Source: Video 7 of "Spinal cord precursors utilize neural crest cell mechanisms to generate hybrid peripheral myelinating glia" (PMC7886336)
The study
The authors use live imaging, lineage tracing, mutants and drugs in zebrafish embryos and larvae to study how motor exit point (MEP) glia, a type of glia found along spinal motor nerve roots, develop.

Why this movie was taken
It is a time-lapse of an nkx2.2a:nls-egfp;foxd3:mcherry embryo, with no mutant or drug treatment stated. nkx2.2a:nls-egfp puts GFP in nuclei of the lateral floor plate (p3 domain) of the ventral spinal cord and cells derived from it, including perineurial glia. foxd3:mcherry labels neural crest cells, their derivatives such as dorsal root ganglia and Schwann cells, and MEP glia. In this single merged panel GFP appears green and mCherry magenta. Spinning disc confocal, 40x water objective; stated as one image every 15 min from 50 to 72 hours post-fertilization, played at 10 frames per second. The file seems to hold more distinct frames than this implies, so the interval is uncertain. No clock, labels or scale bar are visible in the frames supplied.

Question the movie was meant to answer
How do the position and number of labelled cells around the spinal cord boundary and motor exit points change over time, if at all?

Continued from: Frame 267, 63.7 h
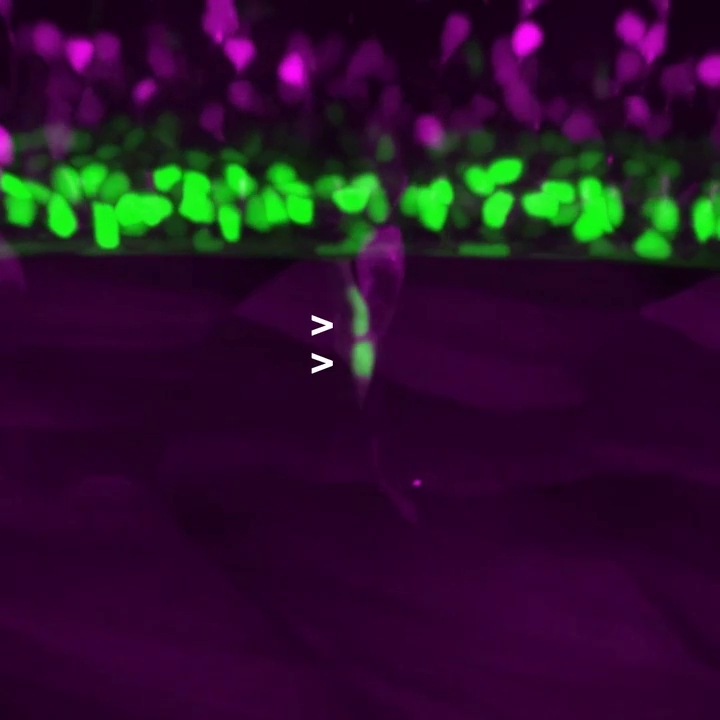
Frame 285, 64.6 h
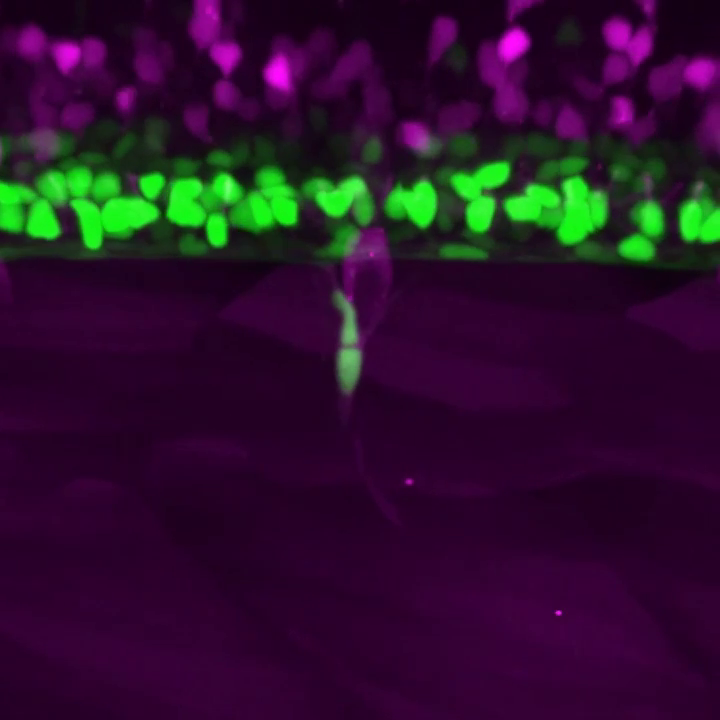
The two daughters stay in line on the motor root and rebuild their nuclei, so the emigrant's division yields a local pair rather than two dispersing cells. The ventral nucleus lengthens and broadens most visibly up to about 64.1 h, while the dorsal one becomes a longer, bent rod whose upper end tilts toward the exit point. The narrow gap between them barely moves relative to the cord, so this is probably nuclear expansion and GFP re-import in early G1, with little migration. The dorsal nucleus may be slimmer because it is squeezed beside the resident foxd3-positive cell, though unequal depth could contribute.

Below the ventral daughter, the foxd3-positive process tapers into a thread that nearly meets the distal cell by 64.6 h, suggesting a near-continuous glial chain, though focus could also reveal it.

The resident cell holds its place with shifting puncta. A fine slanting process appears beside it from 64.0 h, on the side where the dividing cell had sent its shorter arm. No further nucleus is seen to exit.

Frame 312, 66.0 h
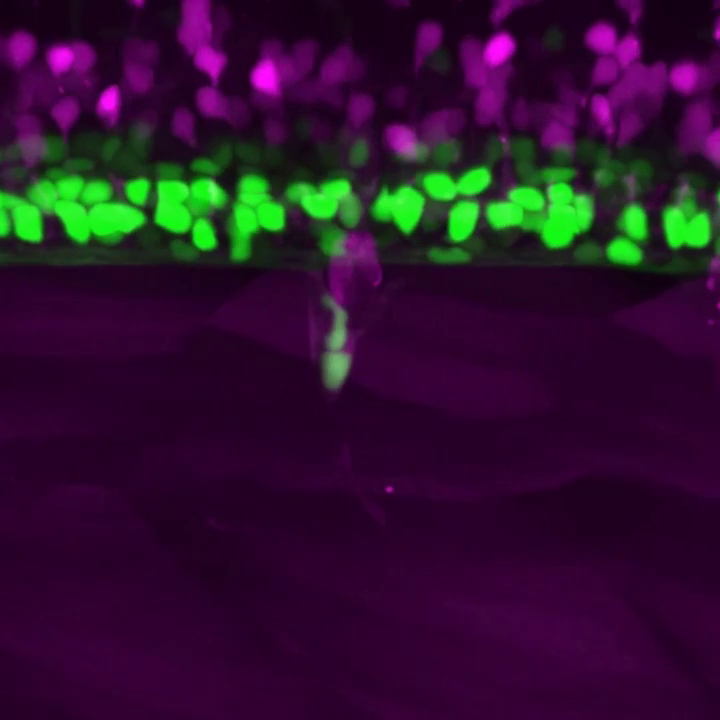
The daughters stay as an in-line pair on the motor root, remodelling in place rather than migrating. From about 65.1 h the dorsal nucleus, still hooked toward the exit point, becomes increasingly kinked and waisted; it is probably moulded by the narrow space beside the resident foxd3-positive cell, since no new nucleus separates. The ventral nucleus keeps its position but ends shorter and broader by 66.0 h, perhaps relaxing as tension along its cell eases. The thread toward the distal cell fades, through retraction or focus change, so a continuous glial chain remains unproven.

The resident foxd3-positive cell changes more: its puncta gather toward its ventral end by 65.3 h, then its hollow oval fills and its outline becomes irregular by 66.0 h. Its edges are probably remodelling around the newcomers. Fine foxd3-positive processes also show alongside the daughters from about 65.5 h.

In the floor plate nearby, an nkx2.2a-positive nucleus stretches ventrally from 65.3 h into a column near the cord's edge. It may be starting toward the boundary, but it remains inside, and no second exit is seen.

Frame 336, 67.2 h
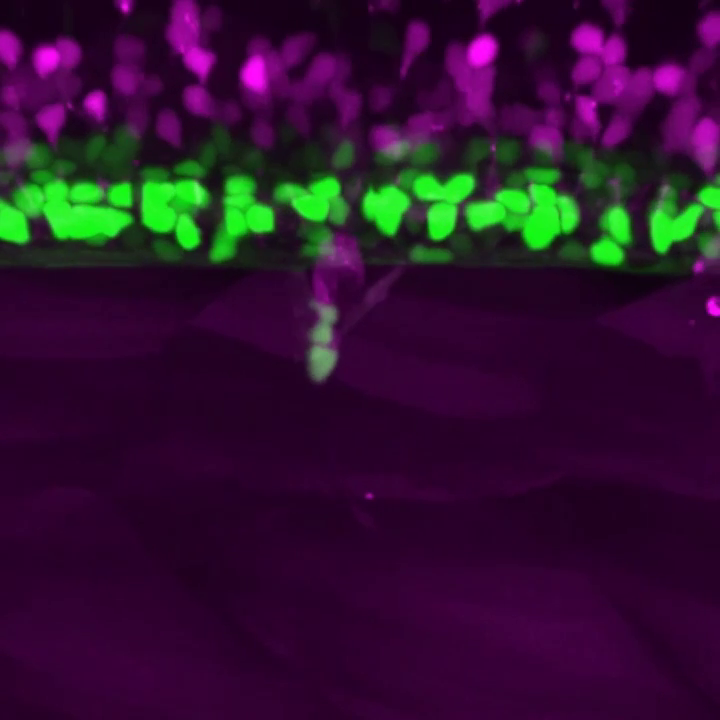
The two daughters settle more compactly on the motor root instead of migrating along the nerve. The dorsal nucleus loses its slender hook, shortening and deepening its waist into two lobes by 67.2 h, while the ventral nucleus stays oval and its foxd3-positive tip draws up slightly toward the cord. The lobes suggest a soft nucleus still moulded by its neighbours. Without chromosome condensation or a released GFP pool, a new division is not supported.

A slanting foxd3-positive profile between the cord's edge and the root becomes clear from about 66.4 h and has a spindle-shaped swelling by 67.2 h. It also carries faint GFP, clearly more than the brighter foxd3-positive resident cell does, so it belongs to a floor-plate-derived cell, most simply as a process of one daughter. It lies on the side where the dividing cell sent an arm at 62.9 h. The distal cell fades further, leaving chain continuity unresolved.

The resident foxd3-positive cell stays at the exit point, and the stretched floor-plate nucleus nearby tilts but stays inside. Rounded foxd3-positive bodies brighten at the field's edge, perhaps debris from a fragmenting cell, though drift also brings them into view.

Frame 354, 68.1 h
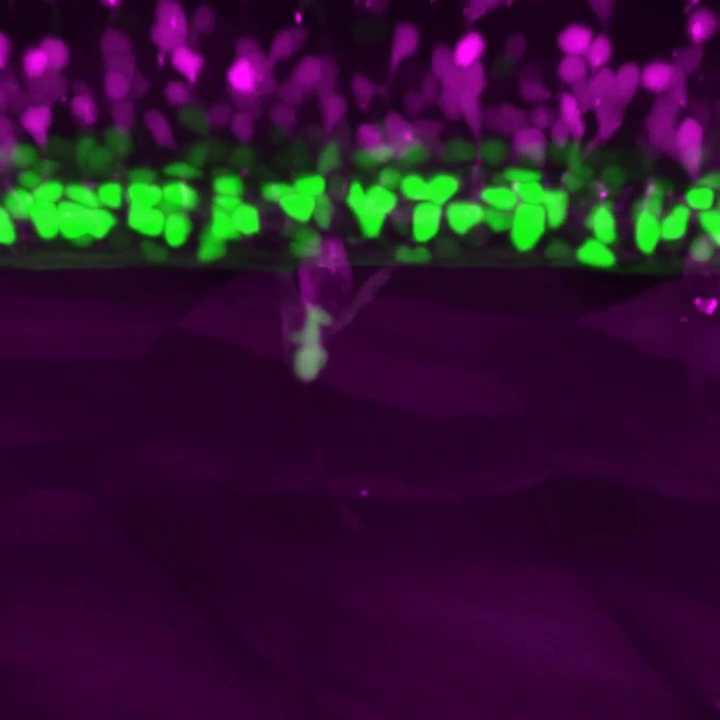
The two daughters remain a resident pair on the motor root, and the dorsal one keeps changing shape without travelling. Its two-lobed nucleus loses its smooth outline from about 67.8 h and by 68.1 h is a thin, angular body with short arms to either side, while the ventral nucleus rounds up. It is probably still being moulded by the resident foxd3-positive cell above, or the cell is spreading, with some GFP outside the nucleus outlining its arms. No third nucleus separates, so neither division nor fragmentation is shown.

The slanting foxd3-positive profile loses its spindle-shaped swelling by about 67.5–67.7 h and becomes a thin strand from the cord's edge to the dorsal daughter's level. This shape, with faint GFP along its length, fits a process of a floor-plate-derived cell, though which one is still unclear.

The resident foxd3-positive cell stays at the exit point, its lower edge now meeting the dorsal daughter, while faint foxd3-positive membrane flanks the pair. No further nkx2.2a-positive nucleus is seen to leave the cord.

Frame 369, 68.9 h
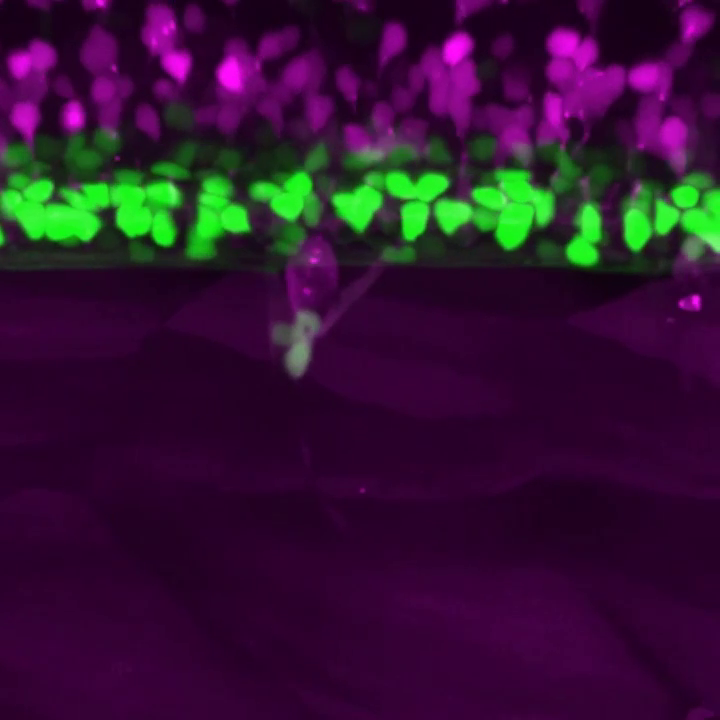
The dorsal daughter keeps reshaping on the motor root without travelling. Its thin, angular body persists until about 68.5 h, then broadens from 68.7 h. By 68.9 h its GFP forms a compact, ring-like mass around a dim centre, with a paler lobe to one side just below the resident foxd3-positive cell. The nucleus is probably folded or indented around a neighbouring process or vacuole, with the lobe as a side extension or GFP-filled cytoplasm. A separate nucleus or fragment cannot be excluded, but no mitotic figure supports a new division. The ventral daughter holds its level, lengthening slightly.

The resident foxd3-positive cell stays at the exit point, its outline a fuller oval with sharper puncta by 68.9 h. The slanting strand, carrying both reporters faintly, straightens and thickens toward the daughters, supporting a persistent process of a floor-plate-derived cell, possibly under tension.

Inside the cord, an nkx2.2a-positive nucleus at the ventral edge, well away from this root, rounds up from its flattened shape without crossing.

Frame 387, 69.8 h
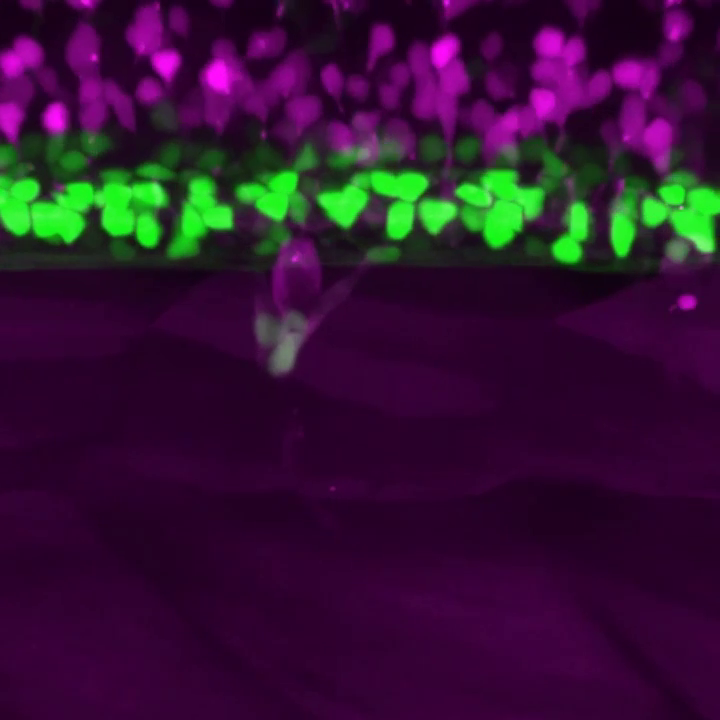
The dorsal daughter's GFP spreads sideways while the pair stays at the same level on the root. Its ring-like mass opens into a hook by about 69.4 h, and by 69.8 h two rounded lobes flank the lower end of the resident foxd3-positive cell, with the side lobe longer and more distinct. The dim centre was therefore probably a cleft rather than a vacuole. Both lobes pale together while the ventral daughter stays bright, which fits one strongly lobed nucleus, perhaps bent around motor axons or its neighbour; a separate third nucleus cannot be dismissed, although no mitosis has been seen to produce one. The ventral daughter barely changes.

The resident cell becomes a cleaner, hollow oval as its foxd3-positive puncta dwindle to one main dorsal spot, perhaps through vesicle movement or turnover. The slanting strand broadens where it meets the daughters, and its other end lies beside a flat nkx2.2a-positive nucleus at the cord's edge; its faint GFP could come from that cell or from a daughter. A column-shaped floor-plate nucleus tilts but stays inside, so no second exit is seen.

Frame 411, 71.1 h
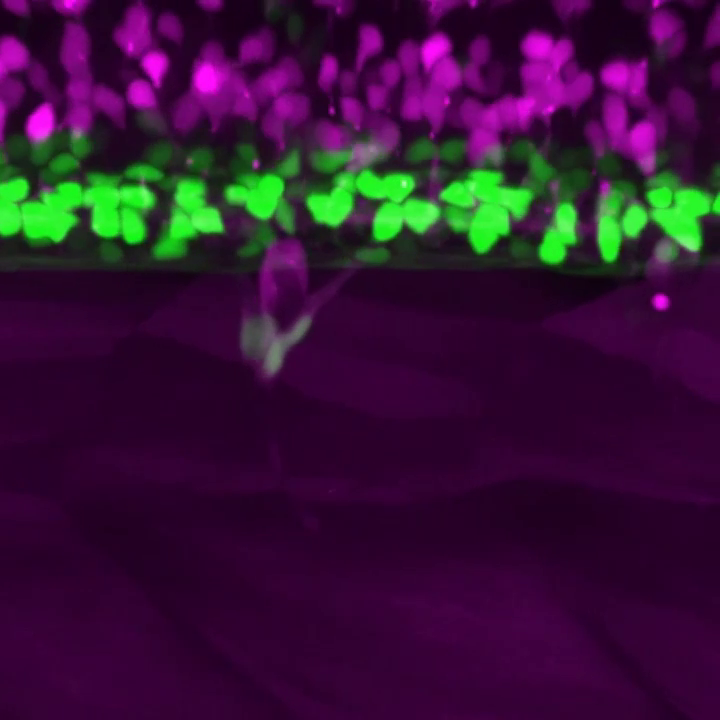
The two daughters part around the lower end of the resident foxd3-positive cell, the ventral one reaching up along the slanting strand. From about 70.0 h a short spur grows from the upper end of the bright ventral nucleus into the strand, and by 70.7–71.1 h it is a slender rod, joined to that nucleus by a narrow waist. The two paler lobes of the dorsal daughter meanwhile close their cleft and merge into one broad, dim body on the opposite side, completing a Y. The nuclear signal therefore remains in two bodies, which favours two nuclei, and no further division or exit is seen. The ventral nucleus is probably entering its own process, which makes the strand an arm of this daughter rather than of the flat cell at the cord's edge. The dorsal daughter dims probably because it moves deeper, though loss of reporter is possible.

The resident cell keeps its post at the exit point. Farther along the cord, near where the next root should lie, a pale nkx2.2a-positive nucleus sits at the ventral edge above faint foxd3-positive signal, a possible second precursor, but it does not cross.

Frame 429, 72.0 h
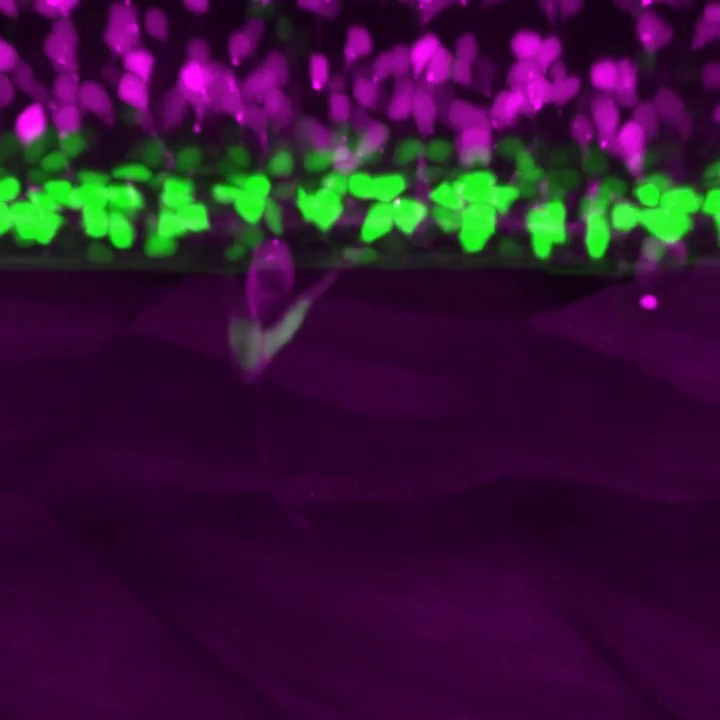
The two floor-plate-derived daughters settle into a V below the resident foxd3-positive cell. From 71.1 h the waist between the rod and the ventral nucleus fills, and by 72.0 h this daughter is one long spindle shifted up along the slanting strand toward the cord. The paler dorsal daughter lengthens ventrally on the other side. So the sister that lay ventral has moved into the strand, while the one that lay dorsal ends at or below its level. The strand may follow a motor branch: in other work, cord-derived root glia surround both dorsal and ventral motor root projections by 72 h (PMC4181976). Axons are not labelled here, so this is a guess.

The resident cell still holds the exit point as a hollow oval. At the distant site, foxd3-positive signal shows more clearly beneath the pale nkx2.2a-positive nucleus, perhaps a second precursor extending outward, but that nucleus stays inside.

Over the movie, then, one nkx2.2a-positive cell visibly left the cord, divided once on the root and kept foxd3 signal. This supports a floor-plate origin for MEP-like glia. The resident cell, present from the start without visible GFP, is more likely crest-derived.

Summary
Motor axons leave the spinal cord at motor exit points, where glia settle on the roots. At 50.0 h, nkx2.2a-positive nuclei were confined to the ventral cord, and one foxd3-positive cell without visible GFP lay just outside it at each visible root. These resident cells are probably crest-derived, perhaps forming dorsal root ganglia. At one root, a nucleus left its place in the floor plate between 55.8 and 56.0 h and lodged at the exit point behind a faint process. It stayed there for about four hours, deforming into a funnel and stalk, then cleared the boundary by 60.6 h, probably by nucleokinesis. It relaxed on the root and divided at about 62.9–63.5 h. GFP released at mitosis shared its outline with foxd3 mCherry, so the cell very probably carried both reporters. Its daughters stayed on the root, changing shape below the resident cell. From 70 h the ventral daughter's nucleus extended into a slanting process carrying both reporters, and by 72.0 h the two formed a V. The nucleus at the other root dropped to the cord's edge and was not seen to leave before drifting out of view.

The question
Partly answered. At one exit point, nkx2.2a-positive cells outside the cord rose from none (50.0 h) to one emerging (56.7 h) and fully outside (61.5 h), then to two after division (63.7 h). The 67.2 and 72.0 h frames show them still close to the root. The resident foxd3-positive cell stayed throughout and never visibly divided, and the floor-plate band remained largely in place. The movie therefore clearly shows one exit and one division, and supports a floor-plate source for foxd3-positive, MEP-like glia. It does not show how often this happens: the other early root drifted out of view, focus changed, and perineurial identity was not tested. Durations assume the clip spans 22 h; it holds about 144 distinct images, so a true 15 min interval would stretch them about 1.6-fold.

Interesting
1. The nucleus was held at the exit point for hours, then passed within one. The opening, or nuclear stiffness, may limit exit. The delay is clear; its cause is a guess. In a companion movie with the drug GM6001, known as a metalloprotease inhibitor, the progenitor stalls at the exit point, so matrix digestion is a candidate. Test by imaging nuclear-envelope and basement-membrane reporters, and by altering lamin or myosin activity in single cells.

2. The emigrant divided only after leaving, along the nerve axis, and both daughters stayed. Other work also describes cord-derived root glia that exit, divide and remain on the root (PMC4181976). Peripheral division may help set glial number at each root. Test by tracking many roots, blocking division after exit and counting glia.

3. The daughters ended on different paths: one entered the slanting process, while the other stayed opposite and grew paler. The process may follow a dorsal motor branch, so the pair could be dividing up the root's axons. Confidence is low, because axons are unlabelled and depth affects brightness. Test by adding a motor axon reporter, and by photoconverting each daughter to follow its territory. Labelling the neural crest would settle the resident cell's origin.

